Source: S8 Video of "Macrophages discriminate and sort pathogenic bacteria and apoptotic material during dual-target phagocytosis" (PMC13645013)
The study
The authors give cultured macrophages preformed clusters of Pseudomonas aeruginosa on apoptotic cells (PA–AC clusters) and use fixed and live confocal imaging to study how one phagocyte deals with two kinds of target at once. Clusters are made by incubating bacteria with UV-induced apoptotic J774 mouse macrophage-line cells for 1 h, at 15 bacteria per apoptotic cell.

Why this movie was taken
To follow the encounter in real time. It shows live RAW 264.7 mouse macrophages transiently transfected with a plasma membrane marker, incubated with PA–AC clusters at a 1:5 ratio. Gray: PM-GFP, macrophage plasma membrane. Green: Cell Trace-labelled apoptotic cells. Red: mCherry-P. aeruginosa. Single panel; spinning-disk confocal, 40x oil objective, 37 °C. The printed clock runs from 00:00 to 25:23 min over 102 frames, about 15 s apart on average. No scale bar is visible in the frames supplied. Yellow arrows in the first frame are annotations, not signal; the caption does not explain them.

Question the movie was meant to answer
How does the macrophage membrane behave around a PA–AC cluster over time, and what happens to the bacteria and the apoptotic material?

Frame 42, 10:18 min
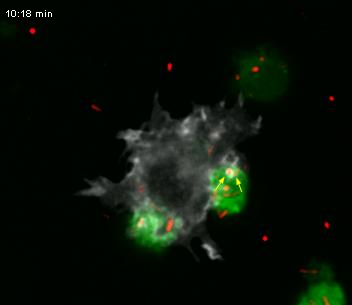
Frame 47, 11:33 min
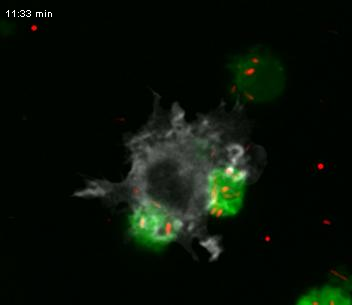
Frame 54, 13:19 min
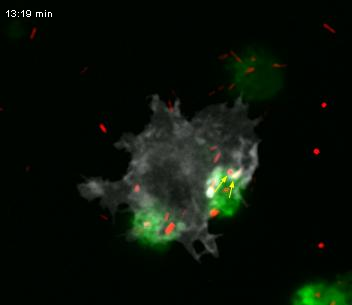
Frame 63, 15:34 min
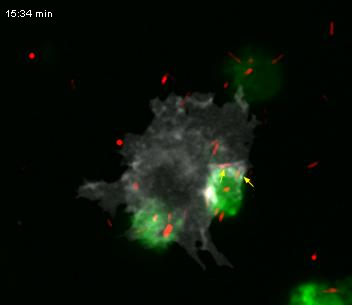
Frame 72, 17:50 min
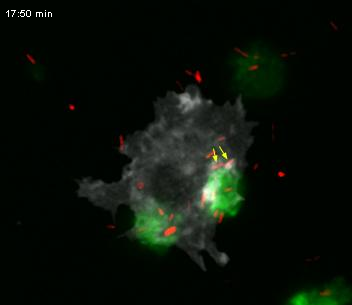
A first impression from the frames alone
Pole-first grip, then a rod tips flat along a taut membrane band before leaving the apoptotic body. Frames: PM-GFP first collars a bacterium seen nearly end-on, with a compact cap around frame 44 and a rim in frames 50-55. The rod then lies lengthwise, parallel to a straight thin PM-GFP band (frames 61-64), and only then separates from the CellTrace body. The neighbouring rod follows, turning nearly end-on around frame 67 before it swings toward the macrophage. Known: rods are often engulfed from a pole. Inference: a cup gripping one pole could act as a lever, breaking the bacterium's attachment by rotation instead of straight pulling. The order of reorientation and detachment goes beyond the statement that bacteria separate from apoptotic material.

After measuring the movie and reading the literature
Membrane-covered bacterium tips as it leaves dead cell
In one movie, a rod-shaped bacterium stuck to a dead cell is covered by macrophage membrane, looks round for minutes, then appears lengthwise as it comes off, but the movie cannot show that turning is what frees it.

The tests that would show a lever could not be run: there is no 3D angle, no force, and no matched rate for unengaged rods. The one comparison available went against it: a bacterium on another body, without visible membrane contact, also turned by roughly 58 degrees. None of the two arrowed bacteria shows the whole described sequence.

Two bacteria sit side by side on a dead cell touching a macrophage. In frames 1-35 they ride from mid-body to its upper edge and foreshorten before membrane covers them, so the end-on pose may precede the macrophage's grip.

Between frames 38 and 41 macrophage membrane reaches the pair, its signal rising from 19 to 110. The compact 'cap' near frame 44 is seen in a shifted focal plane, since the macrophage footprint drops at 40->41 and returns at 51->52, and distant rods become dots and back. Membrane covers the bacterium with at most a faint central dip; a grip on one pole is not resolved.

The left bacterium (1 of 2) does change shape in projection: a 5.3 px spot in frame 56, a 10.4 px horizontal rod in frame 61. Meanwhile focus is stable and a bacterium at the body's centre barely changes. But its overlap with dead-cell dye fell from 0.81 to about 0.5-0.6 while mostly round, and by frame 59 it had already moved outward. Turning did not clearly come first. It is also somewhat elongated in frames 45-47, and merges with its neighbour in 57-58, so the onset is uncertain.

The right bacterium (1 of 2) is not end-on at frame 67. It swings in plane from 3 degrees (frame 60) to about 90 (frame 67) and rises out of the body after frame 63. This order favours the idea, but its dye overlap was already low in frames 50-55 and then recovered, and it had stood near 48 degrees earlier. Annotation arrows disturb several late frames.

S9 shows a comparable sequence, a compact spot in an actin cup and then a rod leaving, with identity resting on the authors' arrows.

The simplest account is that membrane covers and pulls the rods, which turn as they come away. What is seen is coverage, turning and exit; cause is untested. The paper reports membrane surrounding, retracting and pulling bacteria out, and I found no mention of angle or order in the passages read; main figures were not supplied. The nearest opened paper shows macrophages lifting E. coli from surfaces and proposes angled peeling it could not record. What is left as new is the dead-cell substrate and the projected turn of two rods. Fast 3D imaging of engaged and unengaged rods would decide.

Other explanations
1. Rotation as lever or peel (the reader's idea), about 12%. For: R turns about 70-90 deg in plane before it leaves the body outline (1 of 2). Against: L had lost much CellTrace overlap while round and moved as or before it lengthened; R's overlap was already low (0.33-0.43) in 50-55 and then recovered; no force or adhesion measure.
2. Bacterial pivoting or motility as sole cause about 12%, contributor likely. For: 1 of 1 measured rod without visible PM contact (upper body, PM 5-12) goes from 163 deg (frame 52) to 41 deg (frame 64), about 58 deg, then 11 and 6 deg in 65-66, if it is one bacterium; 13% of 115 tracked bacteria did not stay with clusters alone. Against: both PM-covered neighbours move toward the macrophage in the same minutes.
3. Focus change, about 6% for the flip itself. For: real plane shifts at 40->41 and 51->52, which compromise the 'cap' phase. Against: none in 56-64, reference bacterium unchanged. Local tilt out of plane is not excluded.
4. Roll of the whole apoptotic body, about 5% for 56-62. In frames 1-35 the two rods move from mid-body to the upper edge and foreshorten before membrane covers them, so the end-on pose need not be produced by a grip.

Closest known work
PMC3791455 (opened), nearest: J774 macrophages lift surface-bound E. coli by filopodial hook and lamellipodial shovel. Same: macrophage membrane detaches adherent rods before uptake, bonds argued to break in sequence; it proposes peeling by 'pulling with the lamellipodium at an angle' but 'could not record such cases'. Left as new: an apoptotic body as the substrate, P. aeruginosa, and the rod's projected turn, in two bacteria.
PMC11410268 (opened, passages): says filament engulfment relies on attaching to a pole and that macrophages reorient Legionella filaments to find it. Same: an elongated target is reoriented. Differs: filaments, no corpse detachment. Its source PMC3871431 was unavailable; Moller 2012 seen only as a reference.
PMC5158079 and PMC7841155: abstract openings only; P. aeruginosa with apoptotic cells, nothing on rotation in what was seen.

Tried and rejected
Tests the lever claim needs and that could not be run: 3D rod angle and pole position (single-plane movie), force or adhesion, actin or myosin inhibition in live cells, and a matched rotation rate for unengaged rods. The S2 auto-tracking meant for the last mostly caught fixed objects such as the scale bar. The one comparison available, a rod without visible contact, went against the claim. Simple threshold tracking merged neighbours and lost orange bacteria to the arrow mask; seeded watershed still merges L with R in 54-55 and 57-58 and is disturbed by arrows in 63-65 and 67-70. S9 shapes are contaminated by arrows and overlap, so S9 is by eye. Global refocus and whole-body roll were tested and rejected as causes of the change in 56-62.

